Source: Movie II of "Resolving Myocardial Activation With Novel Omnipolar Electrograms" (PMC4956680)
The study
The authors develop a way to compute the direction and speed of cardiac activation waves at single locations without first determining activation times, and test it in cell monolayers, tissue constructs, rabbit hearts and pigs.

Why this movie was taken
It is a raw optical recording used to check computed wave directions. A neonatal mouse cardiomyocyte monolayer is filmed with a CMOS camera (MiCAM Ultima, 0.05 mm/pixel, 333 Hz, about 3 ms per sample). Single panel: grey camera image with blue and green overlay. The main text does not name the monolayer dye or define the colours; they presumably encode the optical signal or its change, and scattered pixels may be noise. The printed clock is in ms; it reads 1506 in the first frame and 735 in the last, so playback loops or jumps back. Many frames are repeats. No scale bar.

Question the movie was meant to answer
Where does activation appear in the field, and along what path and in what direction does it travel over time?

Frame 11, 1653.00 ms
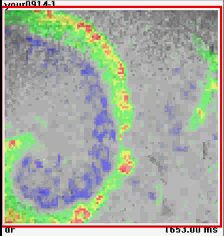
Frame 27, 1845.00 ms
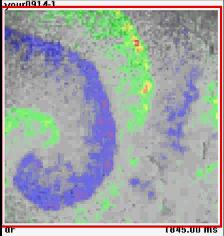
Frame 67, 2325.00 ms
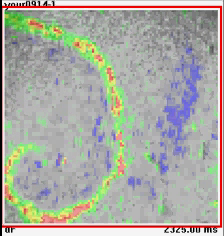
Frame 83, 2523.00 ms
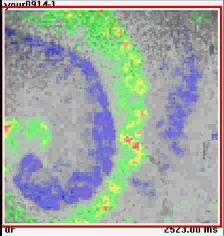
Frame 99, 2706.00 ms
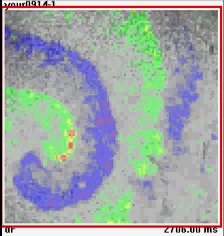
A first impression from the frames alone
The wave breaks on every turn but switches between two fixed sites on alternate turns. Seen: the break opens at the pinch near 303, 1845, 3330 and 4818-4866 ms, and farther along, beside the dark strand, near 2661-2706, 4098-4197 and 5631 ms. When the pinch conducts it fires late, behind its neighbours (2523, 4002, 5529 ms). Inference: the pinch acts as a gate. When it blocks, the arm beyond dies; when it passes the wave late, the next weak site fails instead, but the upper arm survives. One structural defect would break the wave at one place on every turn, so structure and beat-to-beat recovery probably act together.

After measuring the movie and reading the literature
Part of a heart-cell sheet follows alternate turns
In one filmed sheet of mouse heart cells, a steadily rotating wave entered an area on the right on only every second turn, in all seven turns seen; the apparent second break on the other turns looks mostly like slow travel, partly hidden by the display.

First, what could not be tested: recovery time, coupling, cell types and any intervention at the pinch. Raw signals are not available, and this is one monolayer; none of the three other movies opened shows another rotor monolayer.

The movie shows a clockwise rotor in a neonatal mouse cardiomyocyte sheet, turning about every 752 ms. The first reader saw its outer arm break at a pinch on some turns and farther down, near a dark strand, on the others.

The alternation is real in 7 of 7 visible turns. Just outside the pinch, activity peaks at 1.8-2.0 on three turns and 0.1-0.3 on four, alternating, allowing for one turn the file omits. The left field, upper arm and inner pinch respond every time. Power at twice the period marks a wedge with its point near the pinch. One blocking turn, near 4497 ms, is leaky.

The second site needs correcting. Colours behave like a difference from a frame near clock zero: blue almost vanishes near 12, 1506 and 3003 ms, while near 735, 2226 and 3723 ms only the right stays blue. Tissue active in that reference frame cannot turn green, so part of a passing wave is hidden. Blue covers 41% of the gap near the strand. The other 59% is visible and stays grey early, so a temporary gap is real. It then fills late on passing turns, clearly in two of three; the third, 20%, is no better than noise. Delay around the strand is favoured over a lasting break, not proven. Lateness at the pinch is not resolved at 48 ms sampling and is also present on blocking turns.

On the passing turn inspected the wave clears the blue band at the right from its left side, and green appears at the right edge during the next turn; folded kymographs join these into one slow track. No separate source is needed, although the right side fits a slightly longer double period, 1536-1545 ms.

The simplest account is 2:1 conduction block: a fixed region follows half the rotor's rate. The half rate is seen; slow recovery or weak coupling is inferred. This fits the reader's idea that structure and recovery act together, but requires neither two switching sites nor a gate at the pinch.

The authors' legend already notes wavebreaks here. Their Figure 3D shows one window, apparently a passing turn, Figure 11 only vectors and curl, and passages read do not mention alternation. Opened papers report block at slow sites and alternans in related systems; likely closer precedents were not openly readable. I judge it a new example of known behaviour.

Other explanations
1. The first reader's two-site switch (second weak site fails whenever the pinch passes): about 15%. For: a gap near the strand on 3 of 3 passing turns, including early in unmasked pixels. Against: late filling of unmasked pixels, clear on 2 of 3 passing turns and within noise on the third; a blue patch there that clears on passing turns (0.00-0.05 against 0.35-0.44). The lower limb is also active on those turns, at (112,192).

2. Pure display artefact: about 2%. Reference subtraction hides activity inside the blue areas only. The alternating sites were scored by green outside the main blue bands, left-field sites do not alternate, and the clocks are distinct.

3. An independent slow source entering from the right: about 5%. For: right-edge green on 4 of 4 blocking and 0 of 3 passing turns, and a right-side double period fitted at 1536-1545 ms rather than 1504. Against: folded tracks run from rotor side to right edge, and the band clears from the left.

4. Alternans or meander of the rotor itself: about 3%. Against: left-field 2T power near off-period level; upper-arm times of 219-243 ms show no parity.

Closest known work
Nearest opened: PMC4956680 (source): same recording, wavebreaks named in the legend. Left as new: the every-second-turn pattern, the 2:1 region, the continuation to the right edge, and the warning that the display hides activity.

PMC11458432 (opened, passages): cultured cardiac tissue, pacing, alternans and local block where the wave slows, starting spiral pairs. Same: fixed slow site blocks at a critical rate. Differs: paced, no rotor driving a bounded 2:1 region.

PMC5641936 (opened, passages): neonatal mouse tissue model with stable spirals and alternans at cycle lengths of 130-140 ms. Differs: a model, much faster, no 2:1 region found in the passages.

PMC10604593 (opened, passages): review of reentry in tissue models; defects, anchoring and unidirectional block in general.

PMC4850202, PMC3465829, PMC9292734: search openings only, not opened; general rotor and frequency-map background.

From memory, not tested: PNAS papers by Hwang/Lee on complex-periodic spirals from local inhomogeneities and by Kim/Lee on beat-to-beat alternation from spiral waves. A guessed id was not in the open collection and searches did not return them. They may already contain this.

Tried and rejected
Repeated or looped frames as the cause: rejected by distinct clocks. Rotor alternans: not found in left-field controls. Second lasting break: tested by splitting gap pixels into masked and unmasked; weakened, not excluded, because only 2 of 3 passing turns fill clearly. Pinch lateness: not resolved at 48 ms sampling. Far lower-right pixels were used as a noise box and are noisy themselves (2-61%). Onset times at (60,150) in a check mix two turns and were not used. Regional period fits disagree by up to about 50 ms over about four double cycles, so turn-by-turn values carry the claim.

